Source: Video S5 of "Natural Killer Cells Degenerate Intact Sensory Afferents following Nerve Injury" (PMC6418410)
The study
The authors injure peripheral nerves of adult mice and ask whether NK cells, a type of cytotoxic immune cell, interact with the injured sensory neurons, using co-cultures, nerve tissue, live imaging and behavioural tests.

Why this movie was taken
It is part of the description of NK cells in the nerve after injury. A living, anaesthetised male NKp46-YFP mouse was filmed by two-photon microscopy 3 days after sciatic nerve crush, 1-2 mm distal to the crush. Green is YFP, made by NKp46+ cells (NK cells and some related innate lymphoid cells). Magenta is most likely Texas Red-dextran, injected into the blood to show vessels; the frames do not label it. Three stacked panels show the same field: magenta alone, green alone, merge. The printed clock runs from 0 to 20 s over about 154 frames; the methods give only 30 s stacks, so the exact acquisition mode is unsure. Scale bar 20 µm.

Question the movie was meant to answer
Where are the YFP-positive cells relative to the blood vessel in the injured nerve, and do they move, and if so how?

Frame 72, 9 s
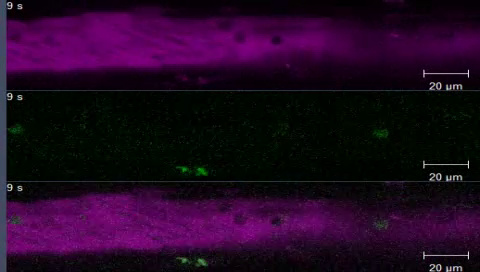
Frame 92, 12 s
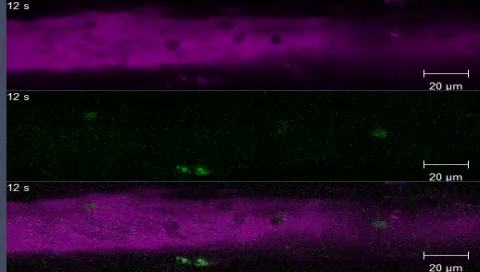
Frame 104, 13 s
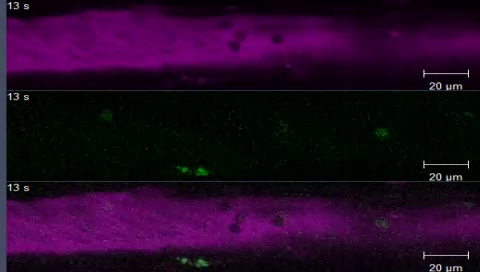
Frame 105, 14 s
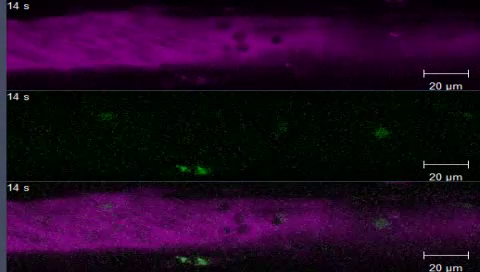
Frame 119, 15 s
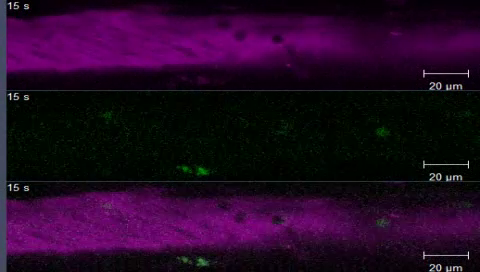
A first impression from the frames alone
One NKp46+ cell goes from rolling to arrest in distinct steps within a few seconds in the living injured nerve. Seen: a YFP+ body overlapping a dye-free gap enters near 5 µm/s and jumps about 14 µm at near 50 µm/s beside a held leukocyte. It slows to about 4 µm/s, nearly pauses, lurches again, then stays within about 1 µm from about 13 s to the end while red-cell streaks rearrange. Known: leukocytes usually roll on selectin bonds and arrest through activated integrins. Inference: the stepwise slowing is bond formation and breakage followed by integrin arrest. It is the only YFP+ cell clearly seen to travel, so it answers the movie's question most directly. Neither molecule is imaged, and this is one cell followed for about 7 s after stopping.

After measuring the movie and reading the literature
An NK-lineage cell rolls, hops, then stops
In a vessel of a living injured mouse nerve, one fluorescent NK-lineage cell rolls slowly, hops past a stationary cell, slows unevenly and stays put for at least 7 seconds while blood keeps flowing; the source paper already reports this rolling and attaching in words.

A leukocyte leaving the blood normally tethers to the vessel wall, rolls slowly, then sticks. The question is whether one NKp46+ cell does this in the injured sciatic nerve, and whether its uneven slowing says anything about molecules. No adhesion molecule is imaged or blocked, so the molecular half cannot be tested here; everything below rests on one travelling cell in one vessel.

That cell is real. It enters at frames 68-69 with a green peak well above anything before its arrival and carries a dark hole in the blood dye (-16 against -0.4 ± 0.6 on the same path earlier). It moves at about 6 µm/s, hops 17 µm in three frames at up to 56 µm/s, continues at about 7 µm/s, pauses once for about half a second, advances again, and from frame 98 stays still for 7.4 s with no more jitter than a stationary cell. The hop is certain, the pause likely, the last lurch borderline.

Blood did not stop. Streak slant, texture and dye level near the cell are unchanged, and an unlabelled leukocyte rolls on at 10-14 µm/s, pausing beside another held cell. The middle of that roller's path is within noise, so I use only its clear stretches. They suggest that a stop-start gait is not special to NK cells.

The hop has a visible setting. A cell with little or no YFP is held at one place all movie. The NKp46+ cell heads straight at it, passes at contact distance and comes out about 4 µm to the side. It had sped up 12 µm earlier, so contact alone did not release it, but obstruction shaped the path. Reading the hop as bond breakage alone goes too far.

On stopping, the dye hole almost vanishes and the green dims while a reference cell keeps its brightness. The cell may have flattened or shifted out of the focal plane; one plane cannot decide.

Calling the stop 'arrest' is reasonable but unproven: a comparable study asks for 30 s. Integrin arrest is textbook expectation, not evidence here; VLA-4 can support both rolling and sticking.

The paper already says that NKp46-YFP cells roll and attach to the vessel wall. The figures viewed show no trajectory, and the one other in vivo movie has no vessel to compare. What is added is numbers for one cell. Many cells, longer recordings and adhesion blockade would be needed to say more.

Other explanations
1. Flow stopped locally. Against: tilt, texture and dye unchanged at the site, the other roller moving. <3%.
2. The stationary YFP is a different cell. Against: continuous track, no earlier green at the site. <3%.
3. Tissue motion, splice or compression. Against: stationary YFP cells move at most 1.3 µm in frames 68-100 while this cell travels about 42 µm; a key frame lies near 72, but the displacement persists. <2%.
4. The hop is purely bond breakage, as the reader implied. For: it starts 12 µm before the held cell. Against: the path is then deflected at contact distance, so obstruction also shapes it. Mixed cause about 60%, bond breakage alone about 40%; one event cannot decide.
5. Pause rather than arrest: the cell may roll on after 20 s. Not excluded, about 30%.
6. Wider vessel at the stop: the outline grows from about 23.5 to 26 µm, perhaps a quarter less wall shear at equal flow (inference). May contribute; cannot alone hold a cell.
7. The stop is entry into the wall. Void loss fits flattening, a shift toward the top or bottom wall, or early crossing; one plane cannot tell. Crossing within about 0.5 s is unlikely, about 5%.

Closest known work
Nearest: PMC6418410 (source, opened by passages): same movie; states rolling and attaching. What is left as new: speeds, the hop and detour, one pause, and void loss on stopping, for one cell.
PMC10151683 (opened by passages): T cell rolling and arrest in inflamed spinal-cord leptomeningeal vessels, integrin blockade, arrest = at least 30 s. Same sequence, different cell and tissue; molecules tested there.
PMC3410440 (opened by passages): review; LFA-1 gives firm adhesion after selectin rolling, VLA-4 can do both; cites VLA-4 for NK recruitment to bone marrow.
PMC7700516 (opened by passages): rolling in 20-25 µm mouse venules, mean 53 µm/s in cremaster (group wording unclear), 20-24 µm/s in diabetic mice. Mean speed here is slower; the hop is similar.
PMC3610295 (opening only): leukocyte-endothelium interactions after brain injury.
Searches for NK rolling in vivo and live nerve-vessel imaging found no closer paper; the open index is limited.

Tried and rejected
Flow stoppage, cell swap, drift and codec jumps were tested and rejected. A free tracker jumped to the clock text on three frames and was replaced by a guided one. The first held-cell search found the lumen's dim edge; a band-pass search corrected it. Dropped on rechecking: a single continuous 12 µm/s path for the unlabelled roller, and calling the held cell YFP-negative. Leaving the lumen when the void fades was not adopted: one plane cannot separate it from a shift in depth.

